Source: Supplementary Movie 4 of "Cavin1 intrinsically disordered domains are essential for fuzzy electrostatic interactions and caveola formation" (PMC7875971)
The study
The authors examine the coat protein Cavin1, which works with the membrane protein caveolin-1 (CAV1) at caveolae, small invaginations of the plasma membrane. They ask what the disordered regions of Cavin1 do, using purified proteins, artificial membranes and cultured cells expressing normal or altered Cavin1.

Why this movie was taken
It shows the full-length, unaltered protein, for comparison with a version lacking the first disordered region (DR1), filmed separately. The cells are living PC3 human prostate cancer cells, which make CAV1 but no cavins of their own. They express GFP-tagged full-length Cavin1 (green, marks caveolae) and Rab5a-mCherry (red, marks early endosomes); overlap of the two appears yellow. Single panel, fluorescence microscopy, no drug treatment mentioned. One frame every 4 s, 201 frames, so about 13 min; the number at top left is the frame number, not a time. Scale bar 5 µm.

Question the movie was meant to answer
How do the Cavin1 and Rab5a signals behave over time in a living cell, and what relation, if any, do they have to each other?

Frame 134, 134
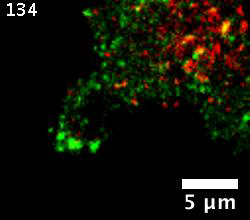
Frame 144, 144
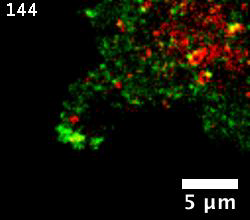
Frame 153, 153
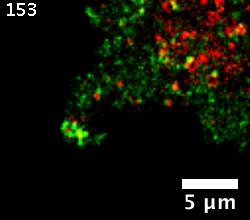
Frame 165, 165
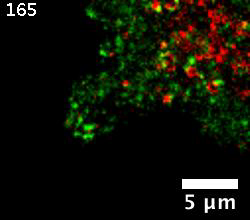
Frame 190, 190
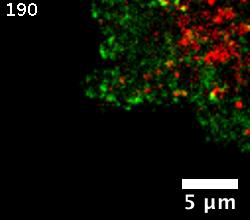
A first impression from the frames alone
The tip's bright Cavin1 clusters loosen just before the lobe snaps inward. Seen: the clusters stay compact and bright for minutes during slow retraction (about frames 89-149). They break into smaller, dimmer pieces at about frames 155-172, and between about 166 and 183 the tip edge moves roughly 3 µm, clearly faster than its earlier pace of about 1 µm/min. Established: caveolae flatten and can release cavins when membrane tension rises, and they re-form when it falls. Inference: load on the last attachment may flatten or scatter the caveolae shortly before the adhesion gives way, so loosening would report tension before recoil. The caveolae could instead be spread by the retraction itself. Dim Cavin1 also returns to the gap between tip and body at frames 161-166, so a change of height or focus is a serious alternative.

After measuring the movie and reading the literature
Caveola clusters spread and fade before tip withdraws
In the one retracting cell tip filmed, bright patches of the caveola protein Cavin1 spread apart and dimmed for about half a minute before the tip faded from view, but there was no real snap, and nothing in the movie can tell rising tension from a change in the tip's shape or height.

The missing tests come first. One tip in one cell was filmed in one plane, with the brightest Cavin1 clipped and no membrane, adhesion or tension marker. The order of events can be measured; their cause cannot.

The lobe shrinks through the movie, and its tip carries the brightest Cavin1. The first reader saw these clusters loosen, then the tip snap inward, and suggested that tension flattened the caveolae before an adhesion failed.

The loosening is there, in one of one event. Tip Cavin1 starts a clear fall near frames 159-162 and reaches half at 167; no comparable fall occurs in frames 90-158. Cluster radius grows from 0.89 to 1.15 um by frames 163-164, and artificial dimming does not reproduce that growth. The footprint holds until frame 166 and then shrinks. However, frames 100-106 had equally spread clusters, so spreading alone is not special; spreading with steep dimming is.

The snap is mostly not there. Front speed stays at 0.7-1.4 um/min until frame 178. The jump that follows is a faint residual spot dropping out. Tip puncta move inward at about 2 um/min or less while fading, and the lower edge retreats at about 2.3 um/min.

The best-supported account is that the tip changed shape and height as it came away. At frames 102-113 the lobe's middle went dark in both colours while the rim stayed bright; it refilled in both from about frame 152, before the tip dimmed. After frame 167 everything at the tip fades together. Three results go against a purely optical account: clusters widened, the dimmest quarter of the footprint was nearly unchanged at first, and the early fall in Rab5a only returned it to its level before endosomes arrived. In-plane unpacking is therefore a strong rival for frames 159-166. Flattening under tension is possible but has no direct support, and the small gain in dim Cavin1 may be refilling of the void.

The source paper mentions the trailing edge and shows only frames 12-17 of this movie. Supplementary Fig. 8A shows Cavin1 bright at a fixed cell's tapered tip, without a time course. The nearest work I opened, PMC11509677, links sudden rear retraction to cavin accumulation and infers flattening as tension builds. What remains new is a single loosening over seconds before a tip is lost. The only other suitable movie, of a mutant, shows no such event and no detaching lobe.

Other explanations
1. In-plane unpacking of the rim without flattening (about 30%). For: radius 0.89 to 1.15 um at constant footprint, not reproduced by simulated dimming. Against: summed tip signal also falls, 83.7k to 68.8k by frames 163-166 and 34.3k by 167-170, so it cannot explain the second stage alone; clipping prevents a conservation test.
2. Tension flattens caveolae and frees Cavin1 before the adhesion gives way (about 14%). For: the order is right, 1 of 1; lobe dim green rises 39 to 47k while bright falls 60 to 28k (frames 153-165). Against: the dim gain is about a quarter of the bright loss and could be void refill; pieces stay discrete puncta; no snap follows; no tension or adhesion readout.
3. Uptake of caveolae into Rab5a endosomes (about 4%). For: endosomes are in the tip at frames 150-163 and leave or fade by 166, as Cavin1 falls. Against: no green-loaded endosome was seen leaving; not tracked exhaustively.
4. Bleaching, splice or display scaling (about 2%). Against: constant body signal, no duplicates. Black clipping and compression blocks do sharpen the apparent edge jump.

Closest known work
Nearest, PMC11509677 (opened in passages): cavin1 and cavin3 time-lapse at the rear of RPE1 cells. Same: cavins at a retracting rear, sudden retraction, and the authors' inference that caveolae flatten as rear tension builds and form when it drops. Different: minutes scale, and apparent accumulation at retraction, not loosening before it. Left as new: a single, seconds-scale loosening of tip clusters before a tip is lost, cause unknown.
PMC6863396 (opened in passages): low rear tension promotes caveolae and retraction; hypo-osmotic shock suppresses rear caveolin-1 and rear movement, reversed in isotonic medium. Different: imposed tension on the whole cell.
PMC3903133 (abstract only): tension flattens caveolae and releases cavins.
PMC5552771 (abstract only): caveolin density falls after hypo-osmotic stretch.

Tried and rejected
Front speed: the 7.4 um/min step is loss of a residual spot, not recoil. Largest-component front flips between objects. A gap box moving with the tip showed no refill; it included background outside the cell, so fixed inner boxes were used, but the refill therefore rests on fixed boxes only. Median of dim pixels is biased by its window; replaced by footprint percentiles. Rab5a falling with Cavin1 was first read as support for height; against its pre-endosome baseline it is not, until after frame 166. Cluster-selective dimming was narrowed, because mid-bright pixels fall most and the top is clipped. Exact loosening-before-release sequence: none found in 6 searches, which see titles and abstracts only.

